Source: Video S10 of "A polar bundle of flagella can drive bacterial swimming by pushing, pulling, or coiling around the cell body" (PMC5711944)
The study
The authors use high-speed fluorescence microscopy to film the flagella of the soil bacterium P. putida, which carries a tuft of several helical flagella at one cell pole, and ask how the flagella are arranged and move as the cell swims and changes direction.

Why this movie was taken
Freely swimming cells stay in view only briefly. This cell was accidentally stuck to the microscope cover slip while its flagellar motors still worked, so its flagella could be followed in more detail. The strain is KT2440 FliC S267C, whose flagellin carries an added cysteine so that the filaments can be stained with Alexa 488 C5-maleimide. Grey level is dye fluorescence: bright signal is stained filament, and in most recordings the cell body is also slightly stained. Single panel, wide-field microscope, blue LED excitation, 61 frames. The frame rate and scale of this movie are not stated, and no clock or scale bar is visible in the frames examined.

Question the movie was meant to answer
How are the flagella arranged relative to the cell body, and does their shape or position change during the recording?

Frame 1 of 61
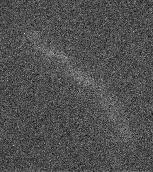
Pseudomonas putida swims with a tuft of helical flagella rooted at one cell pole. Each filament is a stiff polymer of flagellin, joined by a flexible hook to a rotary motor in the cell envelope. When the motors turn together, the filaments can work as one bundle whose rotating helix pushes or pulls the cell, and the motors can reverse direction. Because a helix has handedness, reversal flips the thrust, and the changed load and torque can also bend the hook or reshape the filaments. Here the cell is stuck to the glass, so its working motors cannot carry it away, and the dye on the added flagellin cysteine shows where the filaments lie relative to the body. The test is whether the tuft keeps one arrangement or rearranges.

At the start, the stained filaments probably form a single extended bundle: the signal is one long, faint band with gentle undulations, as expected of a helix seen from the side, and no separate filaments splay from it. The weakly stained body does not stand out, so I cannot yet tell which end holds the flagellated pole or whether part of the band is the body. One frame cannot show rotation; the diffuse band could reflect motion blur, defocus or simply low signal.

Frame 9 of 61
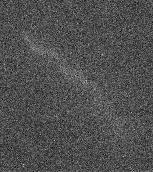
The flagellar tuft is probably still turning as one bundle, with its motors transmitting torque through the hooks while adhesion holds the cell in place. Between neighbouring frames the bends along the more sharply defined half of the stained band change position, and that stretch looks alternately stepped and straighter, while the band's overall course and length stay much the same. A stiff helix spinning about its own axis would look like this, because its side-view crests run along the axis without the filament changing shape. Slight wobble of the bundle could contribute, and noise blurs individual crests.

The direction of rotation cannot be read, since the helix may turn through a large part of a cycle between frames, and no shape yet returns at a regular interval. The opposite end stays broader and fainter and shows no sharp bends, so it could be the weakly stained body; filaments sweeping a wider path or lying out of focus would also look diffuse. No filament splays out and there is no lasting rearrangement, so the tuft has kept its extended arrangement so far.

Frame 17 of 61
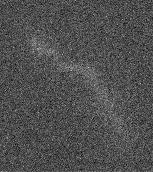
The tuft is still behaving as one rotating helical bundle, and the evidence for rotation is now stronger because its shapes recur. A bright oblique segment partway along the bundle appears at frames 10, 13 and 16, while a pronounced bend with a long curved stretch beyond it appears at frames 14 and 17. Returning to nearly the same shape about every three frames suggests motors driving the filaments steadily through a repeating cycle; random thermal bending would not repeat so regularly. The marked bend at frame 17 is therefore probably one phase of this cycle, not a new filament shape.

Read as the shortest step, the crests advance about a third of a wavelength per frame toward the fainter half. A bundle whose waves run toward its own cell would pull it, but a longer step the other way would give the same frames, so rotation sense and true speed stay open. The fainter half can now be followed as a continuous curved band without crests, which suits a weakly stained body better than splayed filaments. No lasting rearrangement or reversal is evident.

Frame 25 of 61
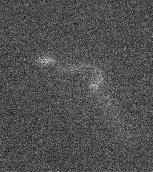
The bundle has left its steady cycle and begun to rearrange, with the first changes in its outer part. Frame 20 still matches 17 and frame 21 matches 18, but from about frame 20 the free end starts to creep inward. Frames 22 and 23 no longer repeat frames 19 and 20: the outer stretch bends more steeply and brightens. By frames 24 and 25 the far end has condensed into a short bright patch and the middle folds sharply, while the fainter half keeps its course.

A rise in motor torque could do this without any reversal. In *P. putida* the motors turn clockwise both when the bundle pulls and when it wraps around the body (PMC9765564), and in a model of this species a pulling bundle starts to wrap once clockwise torque passes a threshold (PMC9021275). Excess torque could bend the hooks or switch flagellin packing to another helical form. This movie does not report torque or rotation sense, so the trigger is inferred. The bright patches may be filament seen end-on or overlapping, so they need not mean added filament. The steady fainter half is now a good candidate for the anchored body.

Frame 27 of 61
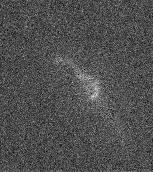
The tuft is continuing to collapse toward the presumed body side, so the rearrangement is not just another phase of steady rotation. In two frames the free end draws in further and its condensed patch fades, while the slack outer stretch straightens into a short oblique arm. Filament signal gathers at the fold, and the fold's bright lower edge advances a little along the faint half, which keeps its course.

Shortening at the tip while signal builds near the base suggests that filament is being reeled inward. Filaments cannot shorten this fast by losing flagellin, so the bundle is probably being wound into a more compact coil. One possibility is that the motors, still turning the same way but through bent, compliant hooks, are starting to wrap the helix around the body from its flagellated pole. This fits if the faint half is the body and the fold marks that pole. A tighter helical form or buckling without wrapping remains possible, because individual turns are unresolved.

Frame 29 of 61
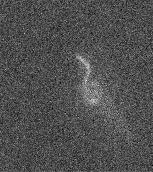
The tuft is still compacting, and its slack outer part now forms open curves of larger radius than the gentle bends of the steadily turning bundle. The free end draws in at each step. At frame 28 most of the filament signal packs into a short, bright segment at the fold, with a separate dim patch beyond it. By frame 29 a sharp hooked arm runs into a broad, hazy oval with a bright rim on its far side, and that rim has advanced a little further along the faint half.

This fits filament being wound into a wider coil, with the bright rim and arm as parts of its turns that lie in focus. Steady torque acting through bent hooks on a buckled bundle could drive that, as could a switch of the filaments to a wider helical form, and wrapping around the body remains plausible. However, the oval could instead be a free loop of buckled bundle, or include the body itself, so my placement of the body in the faint half is still unproven. The large differences between frames show that the tuft has not settled.

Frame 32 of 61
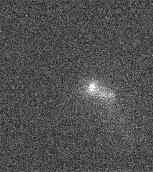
The tuft has finished drawing in its free end, and its filaments now lie at the presumed flagellated pole and point back toward the body side. At frame 30 the outer arm is shorter and blurred, and the oval opens into separate patches around a darker centre, so it was probably a passing loop of filament and not the cell body. By frame 31 the arm is gone, leaving a bright knot with a branch toward the faint half. Frame 32 keeps this layout with a more compact knot, so the large-scale collapse has slowed.

The knot probably marks turns stacked or seen nearly end-on, since pooled stain from the long bundle would look this bright. The branch crosses the faint half's course obliquely, as the first turn of a helix wrapping around the body would. That favours wrapping, but a folded bundle lying beside the body would look similar, and repeated turns along the faint half are not yet visible.

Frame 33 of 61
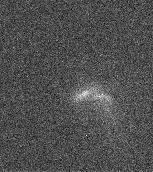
The filament mass at the presumed flagellated pole is still moving, so frame 32 did not mark the end of the rearrangement, as I suggested. Within one frame the compact knot opens into an arch: a short bright arm now slopes out to one side of the fold, and the other limb bends over and runs on into the faint half. Peak brightness falls as the signal spreads along these limbs, which supports reading the knot as turns stacked or seen end-on, not as a fixed clump.

The motors are probably still turning a wide coil or loop, which swings from end-on to side view as it rotates. The limb that follows the faint half fits filament being drawn along the body, as wrapping requires. The outward arm, however, shows that part of the tuft is not yet lying along that course. A buckled bundle flopping around the pole would look similar, and one frame cannot separate the two.

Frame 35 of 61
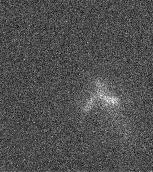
The tuft is still being drawn toward the presumed body side, and its outward arm is now joining that movement. Over two frames the arm swings from pointing away to slanting back beside the faint half, and its tip shifts inward. The other limb brightens and its outer bend moves a little further along the faint half. The shared direction of these steps fits a coil progressing along the body better than a bundle flopping at random, so wrapping gains some support.

A faint third limb appears at frame 34 and is clear by frame 35, extending from the junction on the side away from the faint half. It could be another part of the same coil coming into focus, the filaments near their hooks at the flagellated pole, or one filament separating from the bundle. The limbs probably overlap in projection, so their connections are uncertain. Complete turns around the body are still not resolved, and a rotating folded loop could give a similar pattern.

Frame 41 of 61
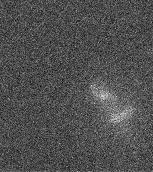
The tuft is now drawn almost wholly onto the presumed body side, and wrapping becomes the better explanation. The outward arm shortens at frame 36 and is gone by frame 37, leaving a zigzag of filament along the faint half's axis. The far stretch then advances along that axis, from the end of the zigzag at frame 38, through a hazy loop at frame 39, to a separate band crossing the faint half steeply at frame 41. A coil wound around the body and still being turned by its motors would show such crossings, with dim filament between them where it passes out of focus.

The limb that appeared at frame 34 stays connected and brightens at the polar end, so it was probably the coil's base and not a filament splitting off. The advance could be true sliding of filament or the apparent travel of a rotating helix. The body outline is still unresolved, so a coil lying beside the body is not excluded.

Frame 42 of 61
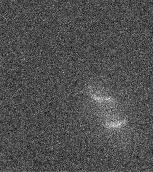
The tuft now looks like a wide coil along the presumed body side, and its motors are probably still rotating it. In one frame the polar stretch and the separate far band change together: both shift to the same side of the faint half's axis, and both now run as shallow arcs of similar tilt. Both also move a little away from the pole, the far one more. Successive crossings of one helix, seen where they pass through focus, would change in step like this, whereas a loosely folded bundle need not. Two crossings need only a little more than one full turn.

The arcs are much wider than the bends of the extended bundle and sit closer together, at about 0.7 of their spacing. Winding of an unchanged helix could not easily give this, so the filaments have probably also switched to a wider, shorter-pitched helical form. The dim signal between the arcs probably comes from the out-of-focus side of the coil, the body's weak stain, or both. A faint haze continues beyond the far arc, so the coil may not yet cover the whole body. A free coil beside the body remains possible.

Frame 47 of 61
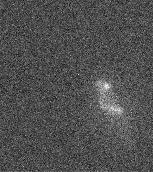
The tuft stays on the presumed body side, and its coil keeps turning, but the two crossings no longer change together. The crossing nearer the pole steepens by frame 44, then lies obliquely and has crept away from the pole by frame 47. The far crossing shrinks at frame 43, appears on the other side of the axis at frame 44, and is lost in haze from frame 45. This weakens my reading of frame 42: the coil does not stay a rigid helix with crossings moving in step.

Meanwhile filament at the polar end bends into a separate limb, which condenses into a bright knot at frame 47. Rotation could be sending crests away from the pole as a fresh turn comes into focus there. The far crossing lies near the free end, which may have gone out of focus, slackened or drawn back. The faint haze beyond the last crossing keeps the place and extent the faint half has had all along, as a weakly stained body would, though out-of-focus filament could contribute. No extended bundle has re-formed, so unwrapping is not evident.

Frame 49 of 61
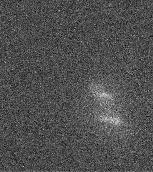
The tuft again behaves as a wide coil turned by its motors, with two crossings moving in step along the presumed body side. The knot at the polar end opens into a shallow oblique arc by frame 49, and both it and the crossing beyond shift away from the pole at each frame. They move by roughly a sixth of their spacing per step, and that spacing barely changes. This partly restores the reading I weakened at frame 47: the knot was probably the fresh turn coming into view, not a limb splitting off.

Matched shifts suggest helical crests travelling as the coil rotates, more than further gathering of filament. The dim stretch between arcs fits the coil's out-of-focus side. Because the steps are small compared with the spacing, the crests most simply run away from the pole, and a free cell would then probably be driven with its flagellated pole leading. Wrapping is favoured, but whether every turn encircles the body is not resolved.

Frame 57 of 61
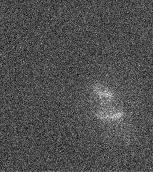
The tuft has settled into a rotating wide coil along the presumed body side, and its shape now repeats. The turn nearest the pole at frame 49 can be followed away from it until, by frame 57, it lies close to where the far turn was. A fresh turn condenses at the polar end at frame 54 and takes its place. Meanwhile the old far turn shrinks to a spot across the axis by frame 52 and fades, as filament near the free end would if it swung round and out of focus.

Frames 44, 47 and 48 match frames 53, 56 and 57, so a cycle takes about nine frames. The uneven turns that made me doubt a coherent coil at frame 47 were therefore probably just phases of rotation. Small, continuous steps also make crest travel away from the pole more secure. The extended bundle repeated about every three frames, so rotation has apparently slowed, perhaps from drag close to the body and on a wider coil, though aliasing could distort the earlier rate. Lasting wrapping is favoured, although turns passing behind the body cannot be seen directly.

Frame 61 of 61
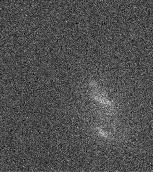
The tuft ends the recording still working as a rotating wide coil on the presumed body side, with no return to the extended bundle. The far turn travels away from the pole, sharpens into a bright oblique arc at frame 59, then shrinks to a spot across the axis by frame 61. The same shrinkage came at about frames 44 and 52, so this third pass supports a cycle of about nine frames, with the free end probably swinging out of focus.

The turn nearer the pole moves less, so the spacing widens by about a quarter. This qualifies my constant-spacing reading at frame 49: the coil flexes or has uneven pitch as it turns, perhaps because its free end is less constrained.

Overall, one extended bundle became a coil that lasted about twenty frames, so the change was no brief buckle. Wrapping explains this best, probably by a torque-driven buckle without motor reversal: *P. putida* motors turn clockwise both when pulling and when wrapped (PMC9765564), and in *Shewanella putrefaciens* wrapping also starts from an instability under clockwise rotation at high load (PMC6299084). Neither torque nor rotation sense is reported here. The faint band kept its place from the first frame to the last, so it is very probably the body.

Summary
*P. putida* turns a polar tuft of stiff flagellin helices with rotary motors, coupled through flexible hooks. Because this cell is stuck to the glass, its motors move the filaments while the cell stays in place. Through about frame 21, the tuft probably turned as one extended bundle pointing away from the body, with shapes recurring every three frames from about frame 10. Its crests, read as the shortest step, ran toward the cell, as in a pulling bundle. From frames 20–22 that cycle broke: the free end crept in, the outer bends steepened, and by frame 25 the middle folded. Filament gathered at the presumed flagellated pole (frames 27–32), opened into an arch at frame 33 and moved along the body, reaching it almost wholly by frame 41. There it became a wide, rotating coil, with crests travelling away from the pole and a cycle of about nine frames, until frame 61. A torque-driven buckle of hooks and filaments, without motor reversal, is the likely cause: the motors turn clockwise in both the pulling and the wrapped mode of this species (PMC9765564), and in a model wrapping starts above a clockwise torque threshold (PMC9021275). Torque and rotation sense are not reported here. The frame rate is unstated, so I cannot convert these times to seconds.

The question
The movie shows clearly that the tuft changes both shape and position: an extended bundle (frame 1) collapses (frames 25–33) and becomes a compact coil on the other side of the pole (frames 41–61). The coil lasts about twenty frames without the extended bundle re-forming. The best reading, which agrees with the authors' caption for this recording, is that a pulling bundle becomes wrapped around the cell body. A faint band keeps its place in every phase, also beyond the coil, and is very probably the weakly stained body; paired oblique crossings lie over it (frames 42, 49, 61). The filament's own shape changes too: the crossings are much wider and sit closer together than the bends of the extended bundle, as expected if normal helices switch to a coiled form. Turns passing behind the body cannot be seen directly, so a coil lying beside it is unlikely but not strictly excluded.

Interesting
1. The first visible change was in the outer part of the bundle, before the sharp fold near the pole. In *Shewanella putrefaciens* wrapping starts from an instability of the proximal filament (PMC6299084), so the order may differ here, though blur could hide an earlier hook or basal bend. Confidence is moderate; faster imaging with a separate body or membrane stain would locate the first bend.

2. The shape cycle lengthened from about three to nine frames. Drag near the body and glass, and on a wider coil, could slow the motors. Confidence in the nine-frame cycle is high, but low to moderate for the slowing because the early rate may be aliased. Higher frame rates, and altered viscosity, would test this.

3. Crests of the coil ran away from the pole while their spacing varied by about a quarter. If wrapped, a free cell would swim with its flagellated pole leading, the same direction as when pulling, which is how the wrapped mode is described in other work (PMC11853445). Confidence is high for crest travel and low for uneven pitch, since projection could mimic it. Two-colour imaging of free swimmers and three-dimensional tracking would test both.

